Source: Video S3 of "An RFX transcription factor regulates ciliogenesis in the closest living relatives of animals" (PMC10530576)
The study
The authors use CRISPR to put early stop codons in the RFX and foxJ1 genes of the choanoflagellate Salpingoeca rosetta, a single-celled relative of animals, and test what these genes do in growth, cilia and gene expression. Each cell normally has one apical cilium surrounded by a collar of microvilli.

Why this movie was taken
It is one of two mutant examples, to be compared with two wild-type movies. The cell is a slow swimmer of the cRFXa PTS-1 strain, whose cRFXa protein is cut short. Cilia were removed with 10% glycerol and cold, and cells were stuck to a poly-D-lysine-coated dish. Live DIC imaging, 100x objective, no fluorescent marker. Stacks of 10 z-slices over 10 µm were taken; how they became this single view is not stated. One frame every 30 s for 60 min; the clock is mm:ss and reads 00:00 again in the last frame, which is 60 min. Cultures contain prey bacteria. Scale bar 5 µm.

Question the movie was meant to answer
What happens at the apical end of a cRFXa mutant cell during the hour after its cilium is removed?

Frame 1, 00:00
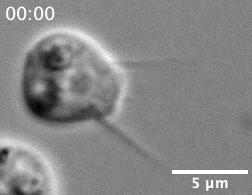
This *S. rosetta* cell has lost its cilium and must rebuild it from the basal body that normally sits beneath the apical membrane. The apical end faces away from the dark, granular vacuoles, which probably hold digested bacteria and mark the base. The smooth round body with a denser centre, in the middle of the cell, is probably the nucleus and its nucleolus.

Two thin processes leave the margins of the apical face and diverge. They are best read as the two sides of the microvillar collar, actin-based and so still standing after the cilium was removed. Between them no ciliary shaft is visible, although a very short stub, or one out of focus, could be missed in DIC.

In an intact choanoflagellate, the beating cilium drives swimming and draws water through the collar, where bacteria are trapped and then engulfed. Regrowth needs tubulin and other axonemal parts delivered to the tip by intraflagellar transport. In many animals, RFX factors switch on genes for this machinery. Here cRFXa is truncated, so the hour ahead tests whether the cell can start a new cilium and how far it can extend it. The smooth, intact outline suggests the cell survived the glycerol and cold treatment.

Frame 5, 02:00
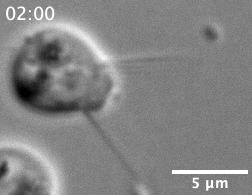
The cell has not visibly started a new cilium two minutes in, but its apical cortex is changing shape and the whole cell is moving. The apical face now bulges forward as a blunt, angular dome between the two collar processes. One process, which at first rose from a tapered cone of cell surface, now leaves a smoothly rounded flank; it swings outward by more than 20° by 01:30, then returns by about 10° at 02:00. The opposite one wavers by less than 10° and at 01:00 and 02:00 tips in the same direction as its partner. The collar has therefore splayed by 15-20° overall, with some pivoting of the loosely held cell added. Cortical actin and membrane tension probably drive the splay, perhaps as the cell recovers from glycerol and cold; settling on the sticky dish could also contribute.

The faint unevenness just outside the apical face is too ill-defined to call a ciliary stub. The basal vacuoles keep shifting and changing outline while the nucleus stays central, consistent with a living cell. Small bodies near the ends of both processes are probably prey bacteria, but none is seen being captured. Two minutes is too short to tell slow regrowth from failure.

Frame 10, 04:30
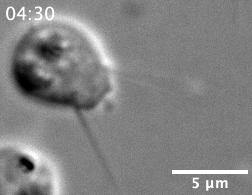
The cell still shows no ciliary shaft at 04:30, and the main change is that its body rocks on the dish. The two collar processes swing the same way, tipping at 02:30, returning by 03:30, then tipping again by about 10° or more, while the angle between them changes less. That fits a loosely held cell pivoting better than active remodelling of the collar. Brownian motion or passing bacteria could drive it.

The nucleus fades after 03:00 and one process becomes faint, probably because the cell rolled relative to the focal plane rather than because either was lost. The basal vacuoles keep rearranging, consistent with a living cell.

The apical dome persists, so it looks like a stable cortical shape. A small body sits just outside its edge at 02:30, is gone from 03:00 to 04:00, and one is there again at 04:30. Coming and going within 30 s, it could be a bacterium or membrane bleb as easily as a ciliary stub.

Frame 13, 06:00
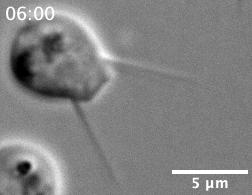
The cell still has no visible ciliary shaft at 06:00, and its collar is intact. The process that had faded returns gradually, faint at 05:00 and sharp by 06:00, again rising from a tapered cone of cell surface, while the nucleus reappears in mid-cell. Their joint return supports the earlier reading that the cell rolled relative to the focal plane; losing and rebuilding microvilli is less likely. The other process barely changes its angle, so rocking has eased.

The small body outside the apical edge is still there at 05:00 but gone by 05:30. That argues against a growing stub and fits a drifting bacterium or debris better, though a stub tilting out of focus is not excluded. The apical face between the collar bases keeps its angular, flat-sided shape, probably held by the cortex.

The neighbouring cell's dark inclusions change shape and position every 30 s, probably food vacuole contents being stirred. Six minutes remains too early to call regrowth failed.

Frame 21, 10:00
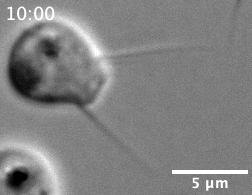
The cell still has no ciliary shaft at 10:00, but its apical surface has been briefly active. The face turns ragged by 07:30, and a lumpy projection appears between the collar bases at 08:00, swells to roughly 1.5 µm at 08:30, is drawn against the face at 09:00 and is gone by 09:30. It is too broad, irregular and short-lived for a growing cilium. A membrane bleb or actin-driven protrusion is plausible, as is a bacterium touching the apical face, since loose bodies pass nearby. In *S. rosetta* prey is engulfed on the collar, whereas waste is sometimes expelled from the apical surface inside it (PMC4012994), so expulsion of material is another possibility. A small vesicle-like spot lies under the face at 10:00, but no uptake or release is visible.

Both collar processes swing about 20° in the same direction while keeping a similar angle between them, and the dark basal vacuole shifts with them. The whole cell has therefore probably pivoted on the dish, with its collar intact. That vacuole also changes from a crescent to a rounder body, perhaps by fusion or by rolling into view.

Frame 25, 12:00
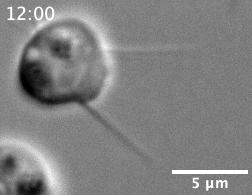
The cell still has no ciliary shaft at 12:00, though its body shape changes. The angular apical face softens into a rounded dome by 10:30. Then, mostly between 11:30 and 12:00, the cell becomes shorter along its apical-basal axis, from roughly 7 to 6 µm, and rounder. The collar processes converge in that same step: one swings inward by about 10° while the other moves only a few degrees. Because they move toward each other, a simple pivot in the plane of the dish does not explain this. The cell may have tilted in depth, which would fit the round nuclear outline becoming clearer, or its cortex may have relaxed or contracted. The flat-sided apex is therefore less stable than I suggested earlier.

A tiny bump at the apical edge at 11:30 is gone 30 s later, so it gives no evidence of sustained ciliary growth. The vesicle-like spot beneath the face cannot be followed, leaving uptake unsupported. The dark vacuoles keep changing outline, consistent with a living cell.

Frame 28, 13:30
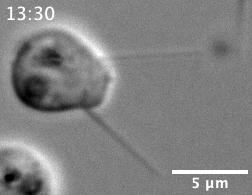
The cell still shows no ciliary shaft at 13:30, and its body has almost completely undone the rounding seen at 12:00. It lengthens from about 6 to nearly 7 µm, mostly by 13:00, and the apical dome becomes flat-sided again, with a distinct corner by 13:30. A cortex that relaxes and re-tenses would do this; so would tilting back, which the fading nuclear outline could support. The collar angle, however, hardly reopens, so a simple reversal of the earlier tilt is not enough.

A bright bump on the apical edge at 12:30 is gone by 13:00, so it is no more a sustained stub than the earlier ones. A short dark streak sharpens inside the cell at one collar base, perhaps a fold of the surface there.

At the base, the dark crescent resolves into a rounded vacuole and a pale spot beside it disappears, by rolling, mixing or possibly vacuole emptying. A probable bacterium appears beyond one collar process but is not captured.

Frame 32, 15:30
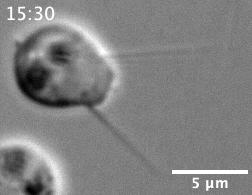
The cell still has no visible ciliary shaft at 15:30, and its apical end is now fairly quiet. The sharp apical corner softens into a blunt dome, but the collar processes hold nearly the same angle, so the collar stays stable while the cortex between its bases makes small adjustments. The dark streak at one collar base is lost by 14:00, which fits a transient fold or a focus change better than a lasting structure. The fainter process looks doubled at 14:00 and 15:30, perhaps because several microvilli of that collar side are resolved.

A tiny pointed projection becomes distinct on the basal flank by 15:30. Its position away from the collar argues against a cilium; a short filopodium, an adhesion point or attached debris would fit.

The basal vacuole becomes darker and more compact, and the neighbour's inclusions keep rearranging, with a broad, paler one in view at 15:30. The probable bacterium beyond the collar fades from view by 14:30 without visible capture.

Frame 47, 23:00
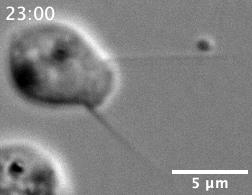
The cell still has no sustained cilium at 23:00, but one site on its apical face, nearer the sharper collar process, repeatedly puts out a small projection and loses it again. A rounded body just under 1 µm across stands there at 16:00-16:30 and is gone by 17:00. A fine projection shows at 18:00-18:30, becomes a knob about 0.5 µm across at 19:00 and is gone by 20:00. The sequence then repeats: a fine projection at 21:00, a knob at 22:00, a broad lump spreading 1.5-2 µm along the face at 22:30, and a smooth, rounded dome at 23:00. Return to one place argues against chance visits by bacteria. Short ciliary starts that swell and are withdrawn would fit, because two of the lumps begin as a fine projection; repeated membrane blebs or ruffles would too. Without a label the two cannot be told apart.

Both collar processes tip the same way by roughly 10° until about 20:30, then swing back, so the cell is probably pivoting again with its collar intact. The tiny basal projection is lost by 18:00, suggesting a temporary protrusion or debris.

Pale basal vacuoles become distinct by 20:30 and dim by 23:00, through emptying or movement out of focus. A probable bacterium now lies near the fainter process, without visible capture.

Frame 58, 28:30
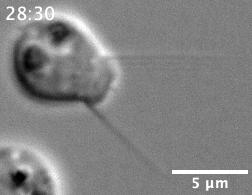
The cell still has no ciliary shaft at 28:30, nearly halfway through the hour, although the active site on its apical face goes through another cycle. A fine projection there at 24:30 becomes a knob at 25:00 and a round body about 1 µm across at 25:30; only a bright patch remains on the face at 26:00, and the face is smooth at 26:30. A small bump returns at 27:00-27:30 and the face is uneven at 28:30. The projection thus thickens and is lost within about a minute instead of lengthening. That could be a membrane bleb, or a very short cilium that swells and is withdrawn; steady axoneme extension is not seen.

Inside, two dark bodies, probably food vacuoles, both shift by roughly 1-1.5 µm toward the flank below the fainter process. The mid-cell one moves mostly by 26:00; the basal one separates from the cell edge between 27:30 and 28:30 and resolves into a round body with a paler interior. The collar angle barely changes, so cytoplasmic movement or a roll about the apical-basal axis fits better than a pivot. The fainter process again looks doubled, supporting several microvilli. The probable bacterium is gone by 24:00 without visible capture.

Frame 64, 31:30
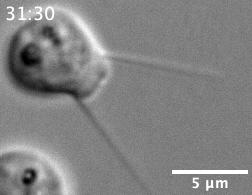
The cell still has no ciliary shaft at 31:30, but the active site on its apical face has made another transient projection. A small dark projection marks it at 29:00 and is a lumpy body by 29:30. It reaches about 1.5 µm long at 30:00, similar in size to the lump at 22:30, shrinks against the face by 30:30 and is gone by 31:00. Broad shape and rapid loss argue against a growing axoneme. Because this is at least the fourth such event beside the sharper collar process, a bleb, an actin-driven protrusion or a swollen, withdrawn ciliary start fits better than a passing bacterium. A small dark spot remains at the apical edge, too little to show uptake or a stub.

Both collar processes meanwhile swing about 10° the same way, mostly after 30:00, as expected if the cell pivots with its collar intact. The fainter process sharpens, suggesting some tilt too. The dark vacuole near the flank moves inward and resolves into two or more lumps by 31:30, through roll, mixing or partial breakup of its contents.

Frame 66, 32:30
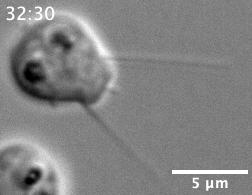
The cell still has no ciliary shaft at 32:30, but its apical face has put out another short projection on the side that carried the earlier bumps, nearer the sharper collar process. A bright bump marks the face at 32:00, and by 32:30 a fine process about 0.5 µm long pokes beyond it. It is narrower than the lump at 30:00, so a very short ciliary stub is possible. A membrane protrusion or attached bacterium remains as likely unless it persists and lengthens.

Both collar processes swing roughly 6-8° the same way, mostly by 32:00, while the basal vacuole shifts in the matching direction. The loosely held cell has therefore probably pivoted again with its collar intact. A tiny projection also appears on the basal flank, so fine surface protrusions or debris are not confined to the apex.

The lumpy vacuole contents near the opposite flank draw into one elongated mass, by regrouping or rolling. A probable bacterium near the sharper process's end at 32:00 is gone by 32:30, without visible capture.

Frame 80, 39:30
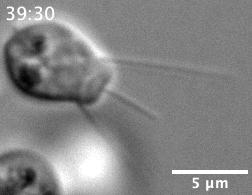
The cell is now regrowing its cilium. The fine projection first seen at 32:30 persists and lengthens from about 0.5 µm to 1.7 µm at 35:00, 2.5 µm at 37:00 and nearly 4 µm at 39:30, a fairly steady rate near 0.4 µm per minute. Straight, apical, sustained extension between the collar bases fits an axoneme built from the basal body, so the 32:30 process was probably its start rather than a bacterium. It rises from the same site as the earlier transient projections, which makes it more likely that some of those were ciliary starts too. A filopodium is now much less likely.

Truncated cRFXa therefore does not block ciliary assembly in this cell, although sustained shaft growth became visible only after about half an hour. Tubulin and intraflagellar transport are presumably supplying the tip. The shaft stays straight in these views, with no beating evident, but 30 s sampling cannot exclude movement.

The body lengthens slightly while the dark vacuoles shift toward the base, through reshaping or roll. At 39:30 a large out-of-focus body, perhaps a passing cell, obscures the sharper collar process, so its apparent shortening is not microvillar loss.

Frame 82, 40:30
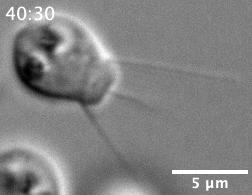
The regrowing cilium stays in place but shows no measurable lengthening in this minute. Its traceable part stays near 3.8-4 µm, while the outer half fades and curves slightly. The shaft has probably tilted out of focus, because an axoneme losing tubulin would not by itself make the remaining shaft fade and swing; a brief pause in growth cannot be excluded.

The cilium also swings about 8-10° toward the fainter collar process, while both collar processes change by only a few degrees. A pivot of the whole cell in the plane of the dish therefore does not explain it. Passive flexing, a roll of the cell or early motility could, but no beat is resolved.

As the out-of-focus body moves away, the sharper collar process can be followed for about 5 µm, confirming that its microvilli were hidden and not lost. The cell's two dark vacuoles shift inward, with a pale crescent beside one, consistent with roll or cytoplasmic mixing.

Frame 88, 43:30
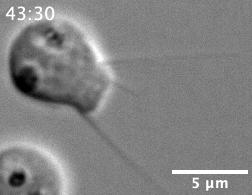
The cell's apical membrane swells around the regrowing cilium, and by 43:30 the cilium has largely gone from view. The shaft can be traced for over 4 µm at 41:00. At 41:30 its basal 1.5-2 µm becomes a thick spindle, at 42:00 this is kinked with a thin shaft leaving its far end, and at 42:30 a cone of apical membrane stretches from the side of the fainter collar process to the shaft, which still runs 2-3 µm beyond it. By 43:00 little shaft remains past the cone. By 43:30 the cone has flattened, leaving a faint line about 1.6 µm long that exits nearer the fainter process than the original shaft did.

The earlier lumps also thickened and vanished within a minute or two, so the cell may be withdrawing its cilium. *S. rosetta* can retract its flagellum within seconds when confined (PMC10770216), although confinement is not evident here. A ruffle folding over the shaft, early bending or tilt could also hide it.

Both collar processes swing roughly 10-20° the same way, consistent with another pivot. The mid-cell vacuole breaks into lumps and streaks, then looks smaller, consistent with mixing or roll; the basal one stays dark and compact.

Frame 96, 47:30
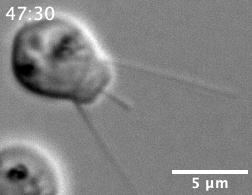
The cell has probably lost its first cilium and started another, with about 2 µm of shaft at 47:30 against over 4 µm at 41:00. No shaft is visible at 44:00. A dot-like stub appears at 44:30 on the part of the apical face where the first shaft stood, away from where the last faint line left the cell, and is about 0.7 µm clear of the face at 45:00. It lengthens at every step after that, averaging about 0.5 µm per minute, close to the earlier rate. A sharp short tip that grows steadily fits new assembly from the basal body better than a long shaft tilting back into focus. The membrane swelling around the first shaft was therefore probably its withdrawal or shedding, though no detached piece is seen. Tilt is not excluded, because the fainter collar process also nearly vanishes at 44:00 and returns.

Both collar processes swing the same way by about 10-20°, mostly between 44:00 and 45:30, consistent with a pivot plus roll. The mid-cell vacuole moves inward, fragments and regroups, as expected from roll or cytoplasmic mixing. No ciliary beating is resolved.

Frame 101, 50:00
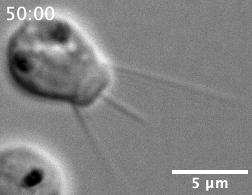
The cell is extending its cilium again: the shaft lengthens at every step, from about 2 µm at 47:30 to 3 µm at 49:00 and 3.5 µm at 50:00. It stays straight at a nearly constant angle between steady collar bases, so progressive tip assembly fits better than a tilted shaft coming back into focus. The rate, just under 0.5 µm per minute, is close to or slightly above that of the first extension and projects back to zero between about 42:30 and 43:30, when the membrane cone stood over the first shaft. Loss of the first cilium followed almost at once by a second round of growth is now the better reading, although no shed piece was caught.

Repeated growth would mean that this truncated-cRFXa cell still has a working basal body and enough tubulin and transport to build another shaft. No beating is resolved.

The collar process nearer the cilium splays outward by about 5° and fades distally, probably through slight tilt. The mid-cell vacuole moves about 1 µm toward the opposite flank, briefly separating into two lumps, while the basal one loosens and recompacts, consistent with cytoplasmic mixing.

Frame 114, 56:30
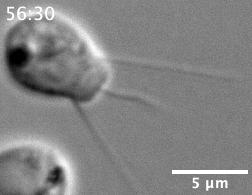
The cell keeps extending its cilium, and the shaft now swings and bends. Traceable length rises from about 3.5 µm at 50:00 to 4.2 µm at 52:00 and 4.7 µm at 53:00, looks shorter at 54:30, then reaches about 6 µm at 55:30. That is longer than was traced in the first extension, and the rate, just under 0.5 µm per minute, is similar, so this truncated-cRFXa cell is probably still supplying tubulin and transport to the tip.

The shaft tips about 25° by 52:00, swings back by about 40° by 53:30, tips again by more than 20° at 54:30 and returns at 55:00, while both collar processes stay within about 10°. At 56:00 and 56:30 it is clearly curved and its distal end fades, so the shorter visible length (about 4.5-5 µm) more likely reflects bending out of focus than resorption. Swings this large without the collar make early motility a good candidate; passive flexing remains possible, and no beat is resolved.

The mid-cell vacuole breaks into faint patches by 53:00 while the basal one becomes rounder and denser, perhaps through mixing, fusion or roll.

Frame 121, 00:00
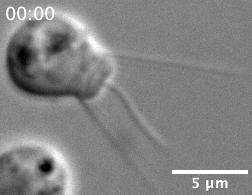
The cell ends the hour with a regrown cilium that has probably begun to move actively. The shaft can be traced for about 5 µm at 57:30-58:00, roughly 7 µm at 59:30 and 6 µm in the last frame. The drop at the end is within what tilt and curvature could produce. Overall growth from 44:00 averages about 0.4 µm per minute, so the cell is still supplying its ciliary tip.

The cilium swings back and forth through up to about 45°, curving into an S at 59:00 and straightening by 59:30, while both collar processes together turn only 10-15° and then swing back. Pivoting of the cell cannot explain this, so dynein-driven bending is now more likely than passive flexing, but 30 s sampling cannot resolve a beat.

The dense basal vacuole loosens after 58:00 as the mid-cell patches regroup, through mixing or roll.

Truncated cRFXa therefore permits assembly in this cell. Whether the late start and interrupted growth are mutant effects needs the wild-type movies.

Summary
An *S. rosetta* cell builds its cilium from an apical basal body, lengthening it as tubulin and other parts reach the tip, in other organisms largely by intraflagellar transport. This cRFXa-truncated cell starts with no visible cilium but a standing microvillar collar. Until about 32:00 it builds no sustained shaft; it pivots on the dish, changes shape, and one site on its apical face repeatedly puts out short-lived lumps of 1-2 µm, at 08:30, 16:30, 22:30, 25:30 and 30:00. The last three begin as a fine projection that thickens and is gone within about two minutes. At 32:30 a projection from the same site persists and lengthens at about 0.4 µm per minute to over 4 µm at 41:00. At 41:30-42:30 membrane swells around this shaft, and by 44:00 it is lost from view. A stub returns at 44:30 and extends at just under 0.5 µm per minute, reaching 3.5 µm at 50:00 and about 6-7 µm near the end. From about 52:00 the cilium swings, and from 56:00 curves, more than the collar moves, so it is probably motile. The collar persists and food vacuoles keep rearranging, consistent with a living cell.

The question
After cilium removal, this mutant's apical end keeps its collar, shows no sustained shaft for about half an hour, then regrows a cilium between the collar bases. The movie answers this clearly for regrowth: growth is visible from 32:30 to 41:00 and again from 44:30, and a curved shaft of about 6 µm stands in the last frame. Truncated cRFXa therefore does not prevent assembly in this cell. In the two wild-type movies a stub is visible by 05:00-05:30 and lengthens without loss, to about 5.6 µm at 16:00 in one and 5.5 µm at 25:30 in the other, at roughly 0.4 and 0.25 µm per minute. The mutant's shaft therefore grows no more slowly once under way; what differs is the late, interrupted start. With two cells per genotype, this is suggestive only. Beating cannot be judged at 30 s intervals.

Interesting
1. The cell may have built its cilium twice. Membrane swelled around the first shaft, which vanished by 44:00; a stub then rose from the original site and grew at a similar rate. Withdrawal is plausible, since *S. rosetta* can retract its flagellum within seconds when confined (PMC10770216). Confidence is moderate, because tilt or a ruffle could hide a shaft and no shed piece was seen. Fast volumetric imaging with a ciliary membrane or tubulin marker, in mutant and wild type, would decide.

2. The lumps before 32:30 may be failed ciliary starts. In the second mutant movie a stub likewise thickens into a mass and is lost near 09:00, and another becomes a round body of about 1 µm at 20:00; no such cycle interrupts regrowth in either wild-type movie. Mutant cilia might be unstable rather than slow to assemble. Confidence is low to moderate, since blebs, ruffles or expelled waste (PMC4012994) could look alike. Labelled axoneme and actin imaged together, with lumps counted in many cells of each genotype, would test it.

3. The apex, a rounded dome at 12:00, is a narrower, flat-sided neck at 43:30 and in the last frame. Cortical remodelling might accompany ciliary growth. Confidence is low, since roll and earlier shape changes could explain it. Three-dimensional membrane imaging of regrowing and non-regrowing cells would test this.

